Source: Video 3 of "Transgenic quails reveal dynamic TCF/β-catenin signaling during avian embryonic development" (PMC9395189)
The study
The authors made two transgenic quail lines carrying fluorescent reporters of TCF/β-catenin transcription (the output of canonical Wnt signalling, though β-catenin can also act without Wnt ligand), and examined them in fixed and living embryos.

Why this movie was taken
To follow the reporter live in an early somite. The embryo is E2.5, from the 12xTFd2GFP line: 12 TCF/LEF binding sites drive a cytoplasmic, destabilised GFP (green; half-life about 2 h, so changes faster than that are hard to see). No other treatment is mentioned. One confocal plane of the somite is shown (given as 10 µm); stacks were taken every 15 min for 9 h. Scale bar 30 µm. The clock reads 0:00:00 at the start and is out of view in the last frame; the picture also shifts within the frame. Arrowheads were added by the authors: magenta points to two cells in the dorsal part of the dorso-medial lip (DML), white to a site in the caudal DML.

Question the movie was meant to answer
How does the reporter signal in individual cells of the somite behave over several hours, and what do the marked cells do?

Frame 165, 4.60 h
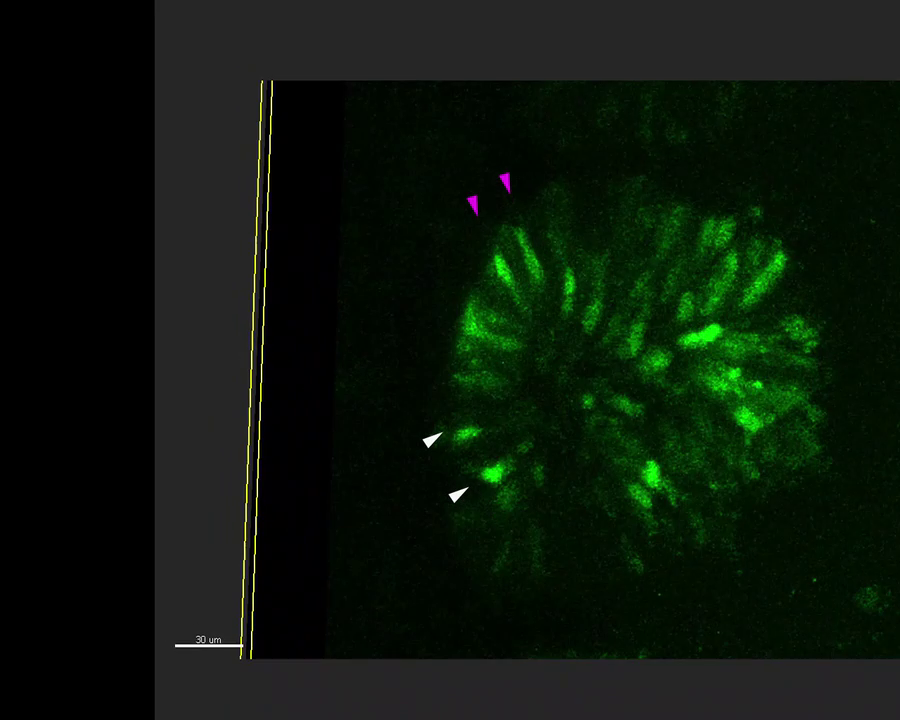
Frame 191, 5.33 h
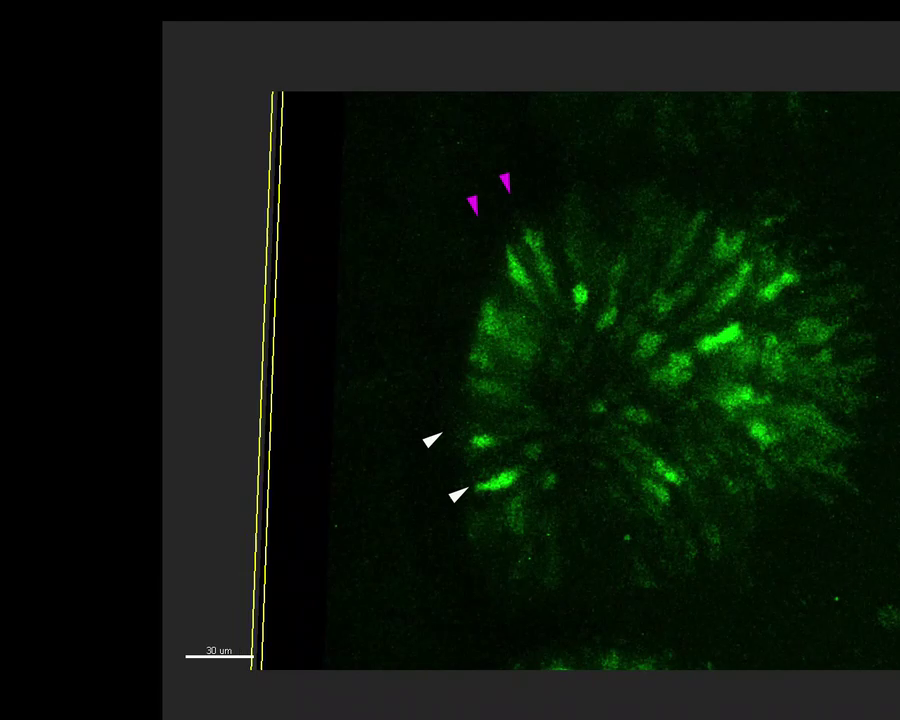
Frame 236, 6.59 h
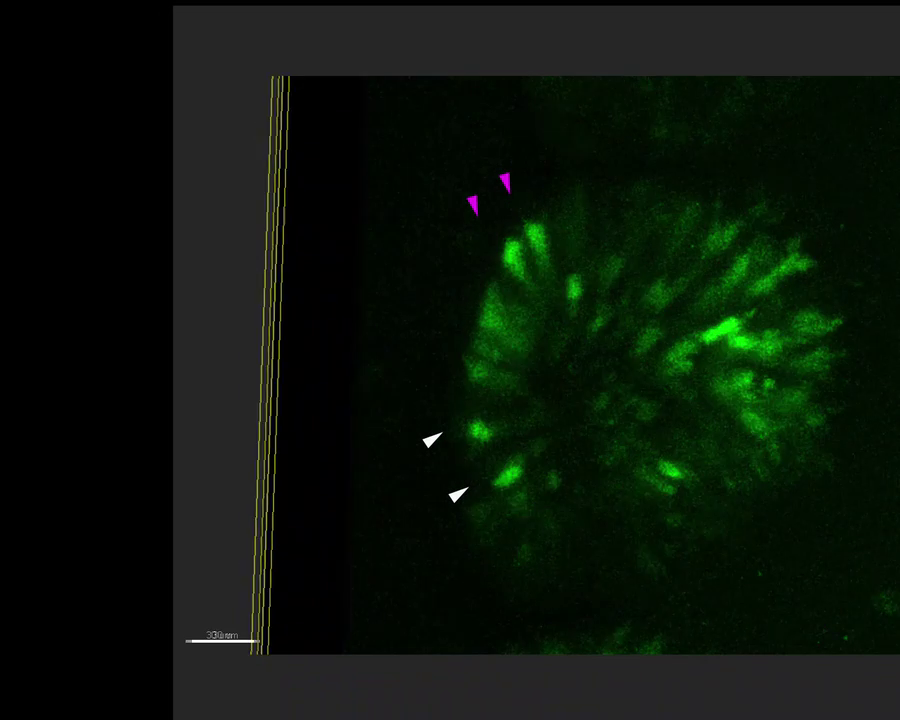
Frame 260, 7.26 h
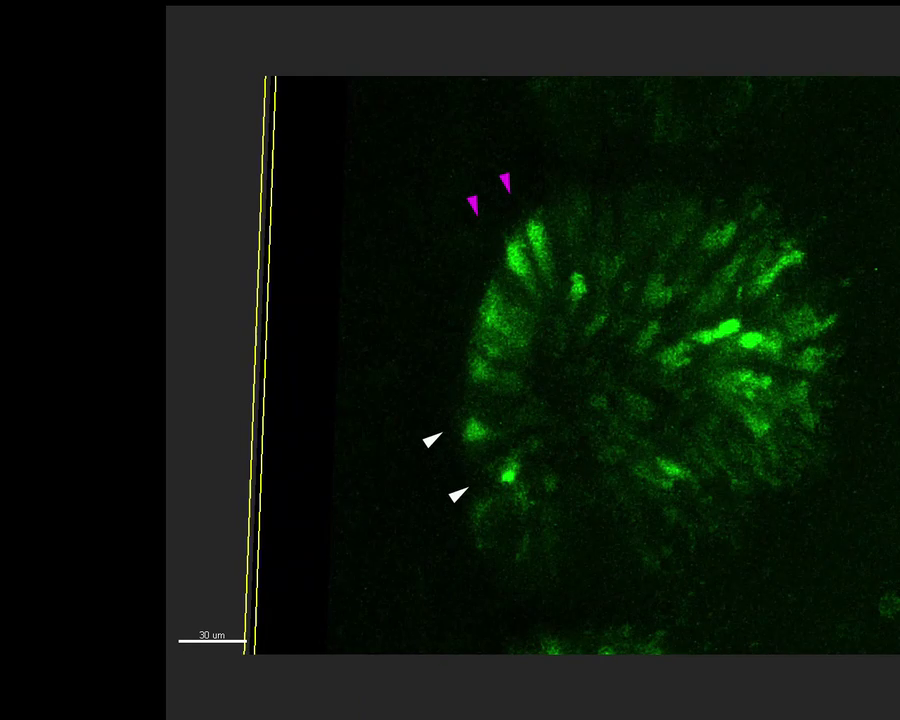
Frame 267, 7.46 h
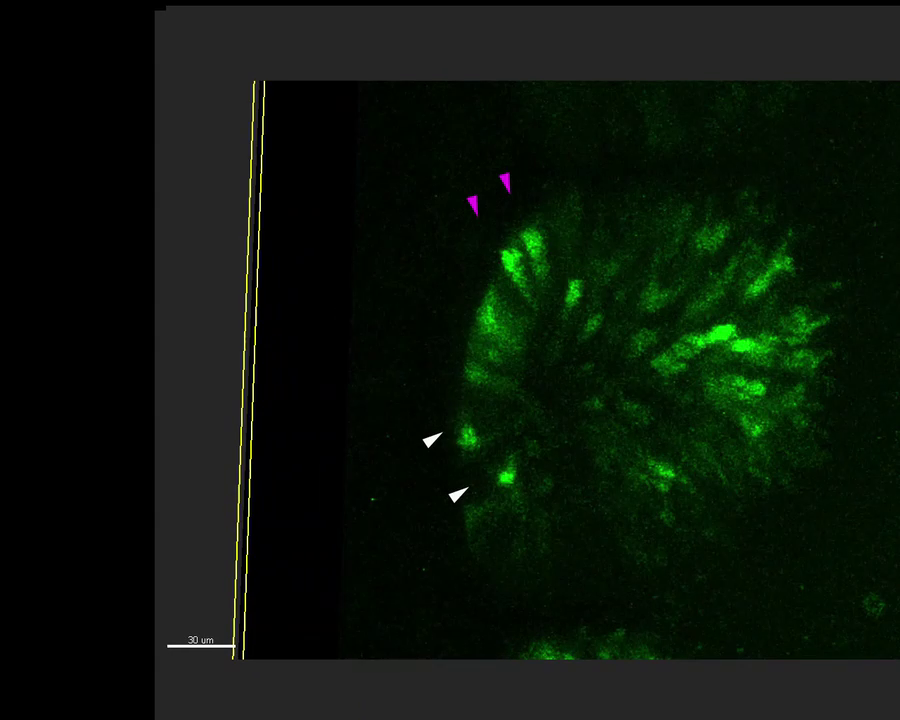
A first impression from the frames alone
Adjacent DML cells strengthen together and hold a high level while the somite as a whole does not brighten. Seen: both cells begin moderate, are clear spindles by about 4.6 h, are strong by 6.4-6.6 h and remain among the strongest at the end. A bright round neighbour just lateral does not rise with them. Known: with a half-life near 2 h, unchanged brightness over about 2 h needs continued synthesis. Inference: a local input, such as NOTCH activation by passing neural crest or release of junctional β-catenin, may act on a pair of cells; common lineage is another possibility. The less medial cell is faint from about 2.2 to 3.4 h, so its identity across that gap is uncertain, and basal crowding of cytoplasm may add to the rise.

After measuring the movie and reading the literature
Two marked somite-edge cells brighten, as paper reports
In one quail somite, the two cells the authors marked at its inner edge brighten for a β-catenin reporter between about 4 and 7 hours and stay bright while the somite average slowly falls, as the paper itself says, but a nearby cell brightens too and nothing in the movie shows why.

What cannot be settled comes first. The movie shows one plane of one somite, with no constitutive marker, no labelled neural crest and no perturbation. It cannot separate new reporter from movement in depth with certainty, and it cannot show a cause.

The dorso-medial lip (DML) supplies the first muscle cells of the somite. The first reader noted that two marked cells there brighten and stay bright while the somite does not. In 2 of 2 marked cells this is visible. Among 37 true time points, the medial cell's peak rises 1.7-fold and its neighbour's 2.5-fold between about 3.5 and 7.5 h, and neither shows a significant trend from 7 to 9 h. The somite mean falls from 51 to 48, so display gain is not the reason.

Several measurements narrow the claim. The rise starts from a trough: relative to the first hour it is only about 1.5-fold for the medial cell and 1.15- to 1.3-fold at the other position. Without threshold or background subtraction, signal in a box around the pair rises only 1.3-fold and ends below its start. The adjoining DML wall rises a little. The round neighbour, offered as a flat control, gains peak and total signal from 4 to 6 h, though its broader average is flat. Six of 38 usable tracks rise at least 1.4-fold, so the marked cells are not unique. 'Together' means only a shared slow trend: step-to-step changes are uncorrelated, and which cell leads depends on the measure.

The faint gap in the second cell probably reflects a change of cell. A bright body moves to the lumen at 2.5 h, is round at 2.75 h and gives way to small pieces at 3 h, while a thin dim body stays and later brightens. This is one event read by eye.

The paper reports the rise in its legend and text, gives 5-6 h for it, and proposes the NOTCH/β-catenin explanation. None of the figures I opened plots it. The nearest other paper opened, the 2016 chick study, supports that mechanism with the same kind of reporter in electroporated embryos; it does not test these cells. The other three movies cannot serve as repeats.

So the finding is ordinary for this source. What remains is a set of numbers, corrections to the neighbour and to 'together', and one probable cell replacement.

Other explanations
1. Crowding of cytoplasm or movement into the displayed plane (about 30% as main cause): for, cells shorten and thicken basally, box total rises only x1.3, single plane; against, segmented total roughly doubles and is held for 2 h. 
2. Wnt ligand acting on the medial wall (about 30% as the upstream cause): for, Wnt1/3a in neural tube by the paper's account, mid-DML wall also rises slightly, and DKK1 halves somitic reporter-positive cells in the 2016 study; against, strong differences between neighbouring cells. Untested here. 
3. Shared lineage (about 10%): two bodies are already separate at the start, but because B's occupant probably changed this is not a clean test. 
4. Change of cell at B's position (about 60%): accounts for the faint gap and means B's early brightness belongs to another cell; it leaves the 4-7 h rise standing. 
5. Display gain or repeated frames (<5%): somite mean falls and repeats were removed.

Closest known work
PMC9395189 (source, opened): same cells, same rise, same proposed cause; no plotted trace. 
PMC4917337 (Sieiro 2016, opened in passages), nearest other paper: 12Tf-d2EGFP electroporated in chick DML, high and low cells, high ones NOTCH- and MYF5-positive, NICD raises it, partly DKK1-resistant. Differs: the passages read use fixed tissue, no single-cell time course. 
PMC6107556 (opened in passages): live chick somites with membrane GFP, rounded dividing cells counted, motion toward the medial lip; no β-catenin reporter. 
LEFT AS NEW: only the measurements and the probable change of cell at one position.

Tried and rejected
First script failed because the grey border was taken for the somite; replaced by green-minus-red masking (20). Global brightening rejected. My earlier claim that A clearly precedes B is withdrawn: order depends on the measure (36). Treating C as a flat control rejected on peak and total, though not on its brightest-700-px value. Synchrony of A and B tested by step-to-step correlation: none found, with 24 noisy steps, so weak coupling is not excluded. Sister origin not excluded as firmly as first written. Automatic tracking recovers A and C but breaks often (38 usable of 663), so it is a rough null only.

